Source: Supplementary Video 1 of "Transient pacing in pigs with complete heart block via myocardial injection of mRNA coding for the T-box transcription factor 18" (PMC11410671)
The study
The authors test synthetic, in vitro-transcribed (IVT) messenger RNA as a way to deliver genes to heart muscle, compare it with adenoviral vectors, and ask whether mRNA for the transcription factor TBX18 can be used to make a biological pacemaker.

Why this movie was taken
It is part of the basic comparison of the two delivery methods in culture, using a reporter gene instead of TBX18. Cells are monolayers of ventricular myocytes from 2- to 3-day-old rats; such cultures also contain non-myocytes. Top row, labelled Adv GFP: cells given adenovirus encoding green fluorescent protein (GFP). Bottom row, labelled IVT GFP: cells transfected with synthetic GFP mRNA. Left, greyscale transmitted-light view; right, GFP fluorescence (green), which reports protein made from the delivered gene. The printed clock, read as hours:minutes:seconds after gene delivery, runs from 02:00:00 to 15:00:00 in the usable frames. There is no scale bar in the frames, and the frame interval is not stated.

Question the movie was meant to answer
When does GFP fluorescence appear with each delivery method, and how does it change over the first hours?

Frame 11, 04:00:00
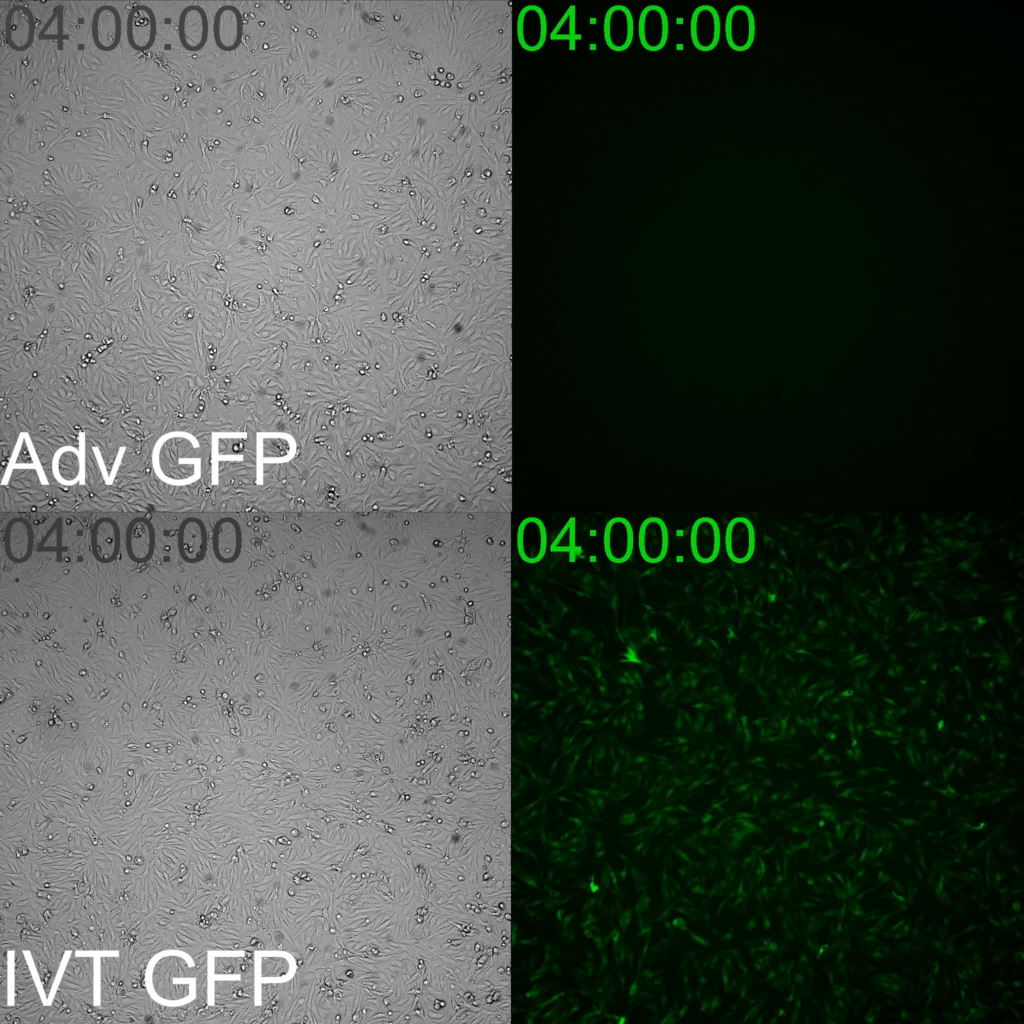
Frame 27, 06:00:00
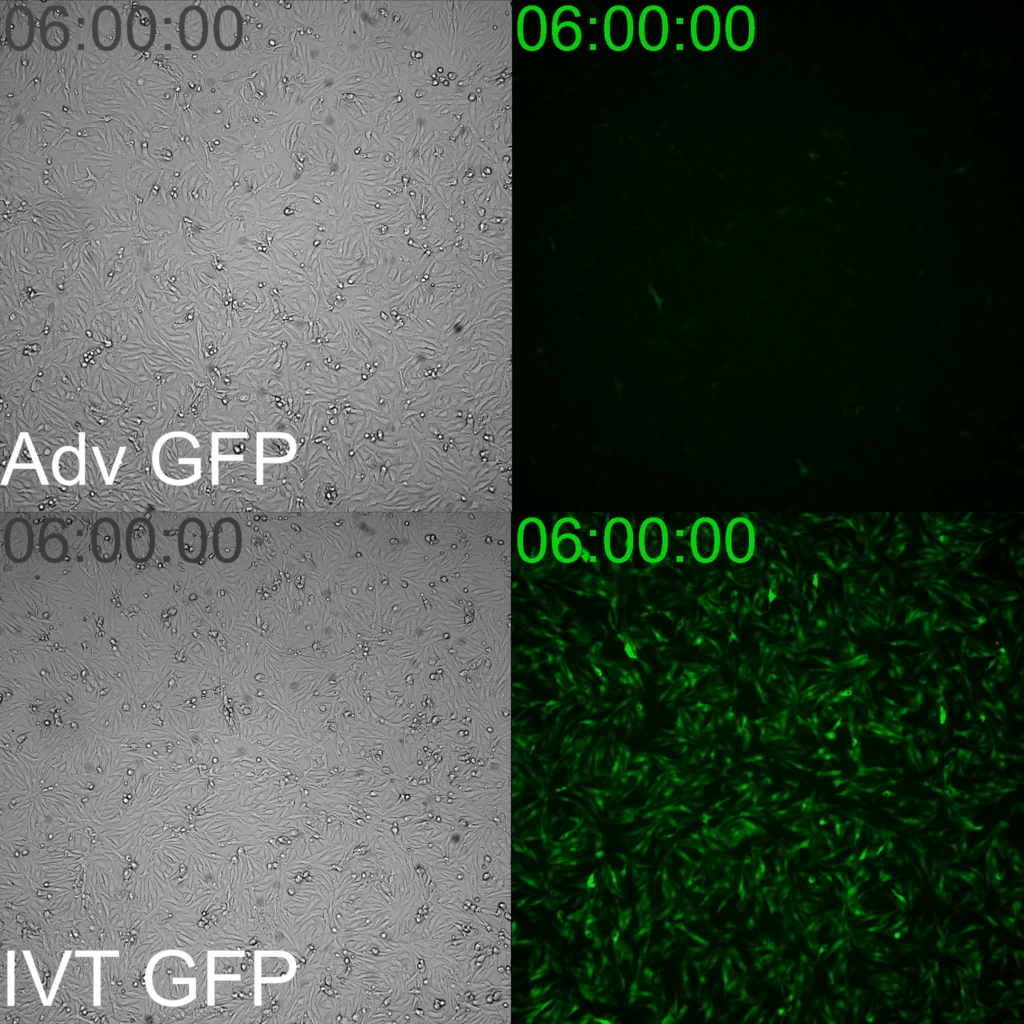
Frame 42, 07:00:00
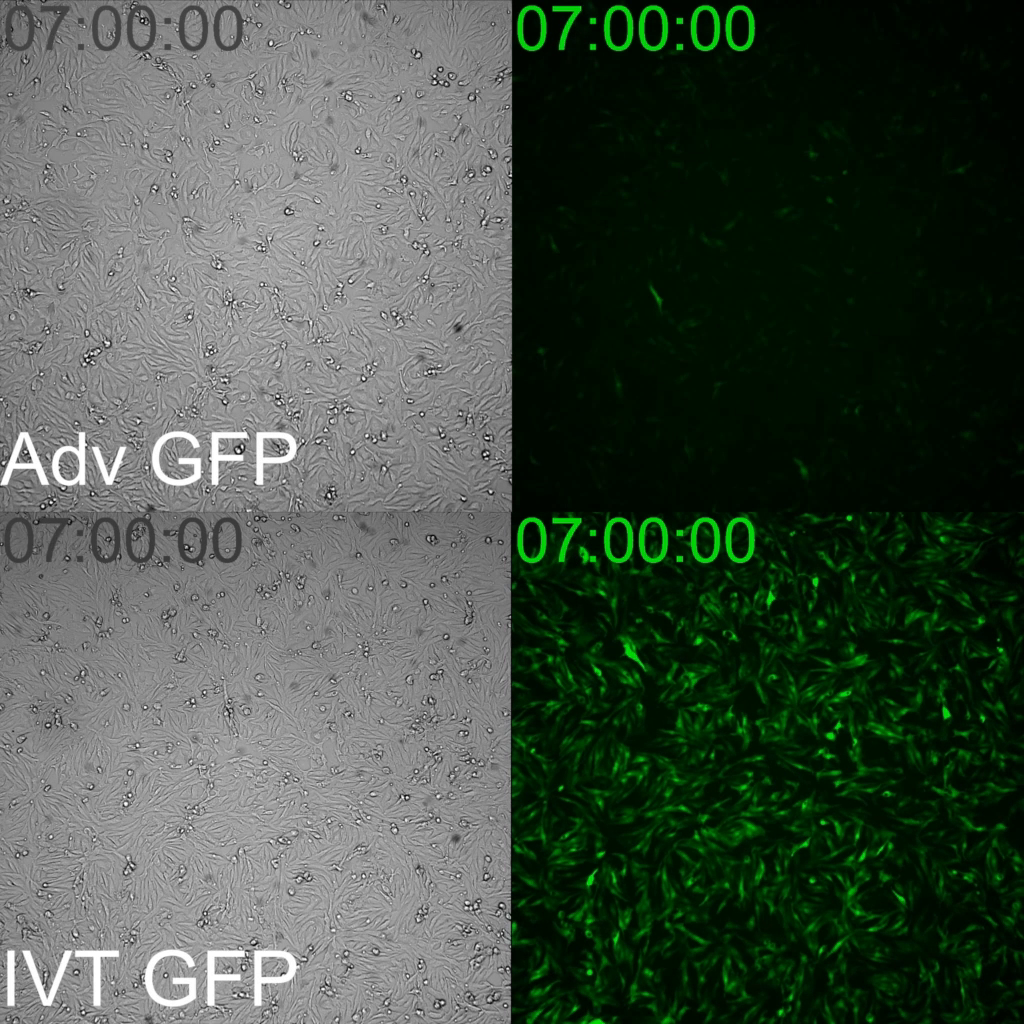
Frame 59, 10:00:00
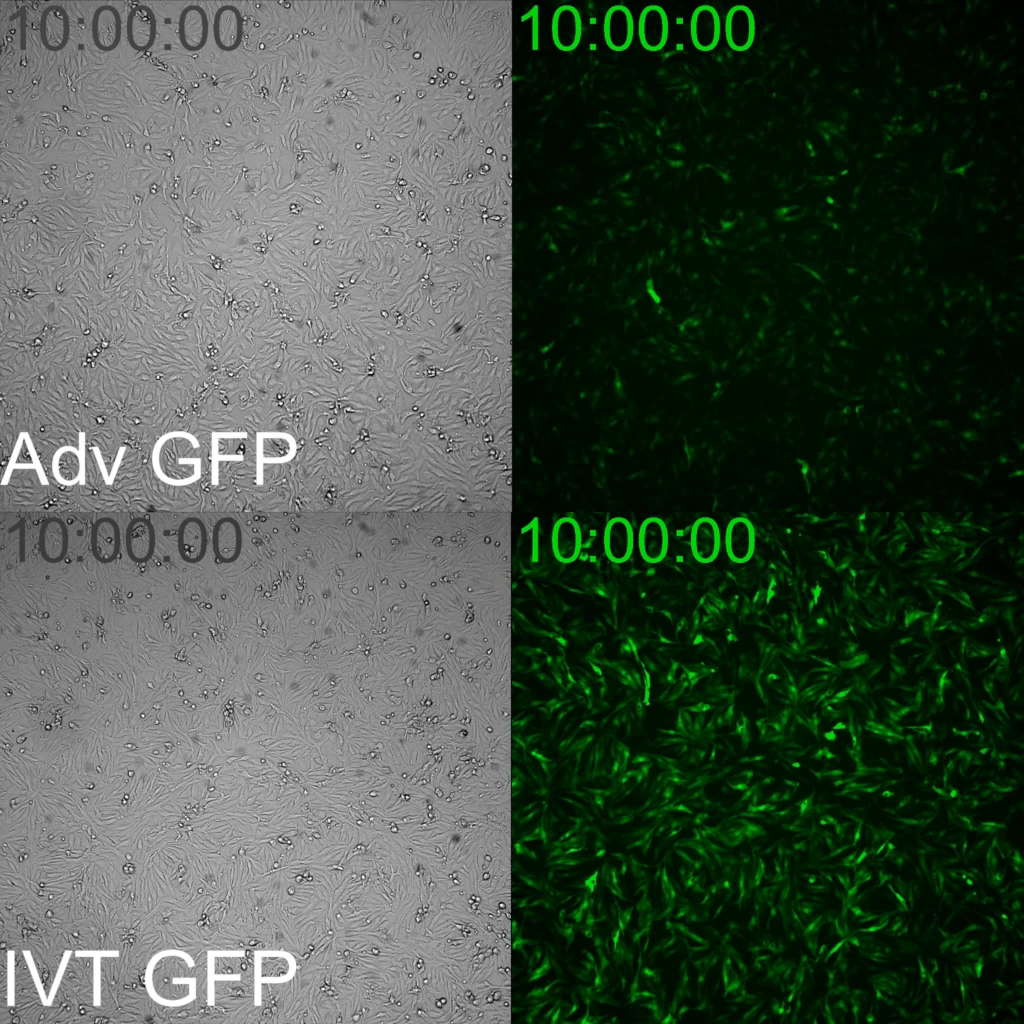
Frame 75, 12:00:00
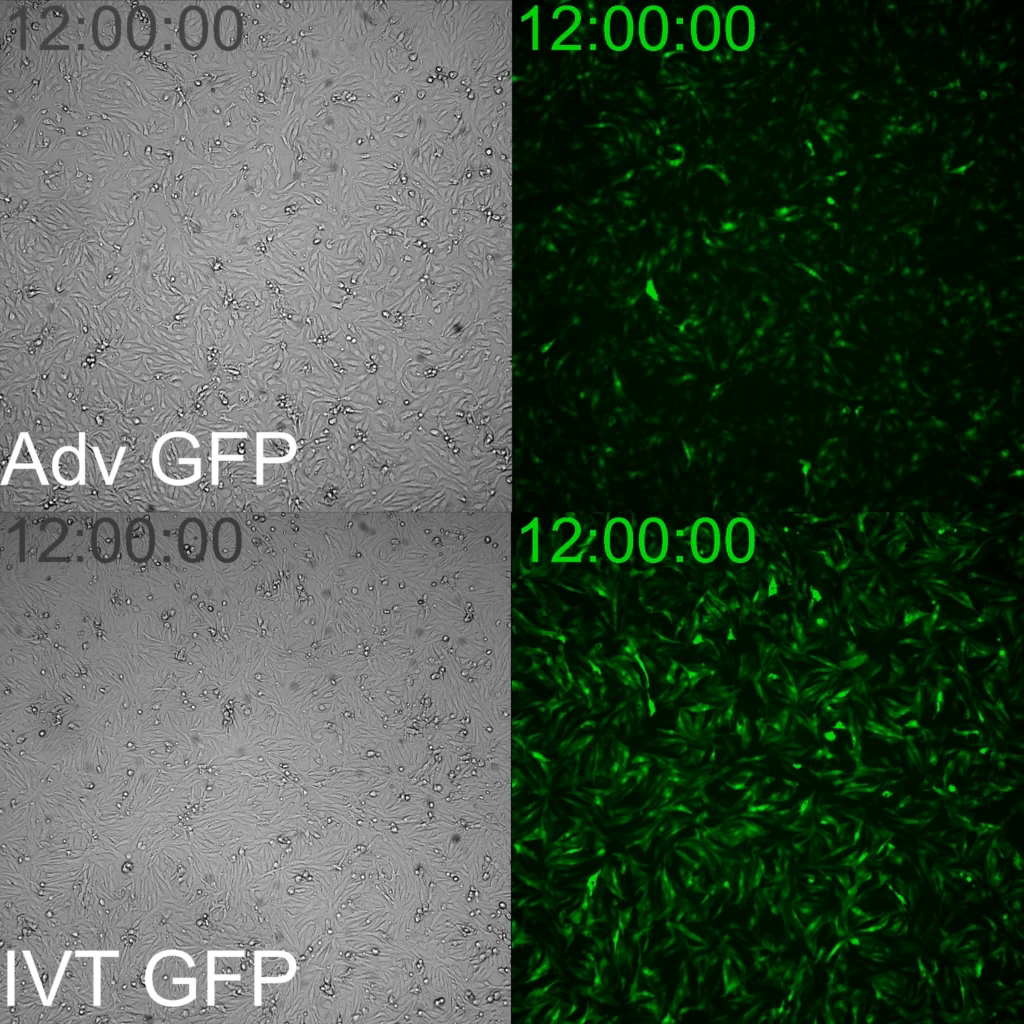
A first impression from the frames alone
MRNA-driven GFP gains roughly halve each hour and the signal is flat by about 9 h, implying a very short effective period of translation. Seen: GFP rises steeply to 4-6 h, each later hourly gain is roughly half the previous one, and the signal stays flat to 15 h with nearly the same cells lit. Inference: if GFP is stable, halving gains mean that net delivery of new fluorescent protein decays with a half-time near one hour, much faster than the roughly 11 h mRNA half-life modelled in A549 cells (PMC4169511, cited in the notes). Candidates are rapid mRNA decay in heart cells, a translation block triggered by sensing of synthetic RNA, limited release of mRNA from endosomes, or fast GFP turnover that balances synthesis. Only the last predicts that synthesis is still active on the plateau. Typical cells appear below the display limit, but unknown contrast settings and bleaching remain caveats.

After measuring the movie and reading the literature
Messenger-RNA-made GFP stops accumulating by about nine hours
In one culture of rat heart cells given synthetic GFP messenger RNA, each hourly gain in fluorescence after 5 hours is about half the one before and the signal is flat by about 9 hours; the paper plots this curve, and whether the RNA stops being translated or new GFP merely balances lost GFP was not tested.

The test that would say why the signal goes flat, GFP mRNA by the hour or cycloheximide on the plateau, cannot be run on a movie and is not reported in what I read. What follows separates what is seen from what is not tested.

Seen. Neonatal rat ventricular cultures given GFP mRNA light up at 3-5 h and then stop brightening. The movie holds 14 real images, padded with repeats. From 5 h each hourly gain of the sheet mean is 0.54-0.58 of the last, for six steps; gains decay with a 1.14 h half-time, and 98% of plateau is reached by 9 h. Of 502 tracked cells or peaks, 485 gained less than half as much in 9-10 h as in 4-5 h. From 10 to 15 h, 293 stayed within 10%, 30 rose and 179 fell, so the flat mean hides decline in about a third. In the adenovirus row the same measure finds rises in 259 of 259, or 191 of 197 when picked earlier. Clipping does not explain it, and the movie follows published Fig. 1b (r = 0.9998).

Not tested: cause. A rise to plateau reveals only a dominant loss rate. Short-lived mRNA with stable GFP and durable mRNA with GFP lost at 0.66 per h fit identically (rms 0.139). The first reader's 'near one hour' needs fully stable GFP; other reasonable choices give 0.4-3 h. The later series in Fig. 1c, read by eye and with unstated settings, gives 24/15 h about 1.13, 48/24 about 0.75 and 72/48 about 0.43. Stable-ish GFP (60 h) matches the second only; fast turnover with 18 h mRNA matches the third only; none tested matches all. Bleaching predicts a jump after imaging stops that is not plotted, but bleaching may contribute to the falling cells.

TBX18 mRNA in the same cell type lasts about a day and TBX18 protein rises to 24 h, which speaks against general mRNA destruction or translation arrest, though it is a different message. I lean to early loss of productive GFP translation (about 50%) over balanced turnover (about 30%).

Known. Fig. 1b already plots the plateau; text calls it a peak within 24 h. Supplementary Fig. 1 gives dose but no hourly data. The same onset-rise-steady shape is modelled in PMC4169511, and functional against physical half-life is discussed in PMC5156912. What is left as new is a number and cell counts for one heart-cell culture: a new case of a known kind, modest interest.

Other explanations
1. GFP loss balancing continuing synthesis, about 30%. For: fits the 15 h curve as well as the preferred model if mRNA barely decays (rms 0.139), and predicts a flat 24/15 h (1.00), nearer the plotted 1.13 than the 30 h GFP model. With 18 h mRNA it predicts 72/48 = 0.40, close to the plotted 0.43. It also fits the long-lived TBX18 transcript. Against: 18 h mRNA predicts 48/24 = 0.40, plotted 0.75; non-decaying mRNA predicts no fall by day 3, but signal falls. Needs GFP half-life of 1-2.4 h, short for ordinary GFP (established knowledge; the A549 model uses 0.056 per h).
2. Photobleaching by hourly imaging, about 8%. For: same mathematics; 179 of 502 peaks fall more than 10% from 10 to 15 h. Against: with 18 h mRNA, signal should grow about 2.6-fold from 15 to 24 h once imaging stops; plotted about 1.13, if the wells and settings match, which is not stated. Adv peaks rise under apparently the same imaging (259 of 259), but accelerating synthesis could mask bleaching.
3. Clipping, detector ceiling or repeated frames as cause of the plateau, under 2%: contradicted by checks.
4. Translation block by RNA sensing, about 8%. Untested. N1-methylpseudouridine and phosphatase treatment and rising TBX18 protein argue against a general block, not a GFP- or well-specific one.
5. End of uptake or endosomal release, about 4% alone: released stable mRNA would go on making GFP. It may act together with the main explanation. Complexes were left on overnight (<12 h), longer than the slowdown, if these wells followed that protocol.

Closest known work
Nearest: PMC4169511 (opened in passages), single-cell GFP mRNA lipoplex kinetics: onset about 3 h, increase, then steady level. Same shape. Differs: A549-type rates of 0.062 per h for mRNA (about 11 h) and 0.056 per h for GFP (about 12 h). With its GFP rate my fit gives mRNA half-life 3.0 h but a poor fit (rms 0.59).
PMC5156912 (opened in passages): states the distinction between physical and functional half-life of transfected mRNA; other cells and reporters.
PMC3873397 (opened in passages): GFP mRNA in neural stem cells peaks at 24-48 h, falls by 72 h; coarser sampling, later peak.
PMC6145106 (opened in passages): live mRNA expression in dendritic cells, still rising when recording ends at 4 h.
PMC7150433 (opened in passages): modified mRNA in neonatal rat cardiomyocytes read at 24 h only in vitro.
PMC8154517, PMC8811815, PMC9332902 (opened in passages): no hourly plateau in the passages returned. PMC11884593 (opened): no match for the words searched.
Left as new: only the number (1.14 h decay of gains) and the per-cell counts, in heart cells.

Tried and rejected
Clipping and repeated frames. Local effect (9 of 9 tiles). A549-like 11 h mRNA with 30 h GFP (rms 3.33). Spots bright at 2 h as a bleaching control: rejected, several saturate, move or vanish. Plateau time against brightness: present, confounded. My first claim that the later series favours a 1-2 h functional half-life with 30 h GFP: withdrawn, because that model misses the plotted day-to-day ratios too and the estimate moves with assumed GFP stability and maturation. Ten searches of openly licensed titles and abstracts found no hourly GFP plateau in cardiomyocytes.

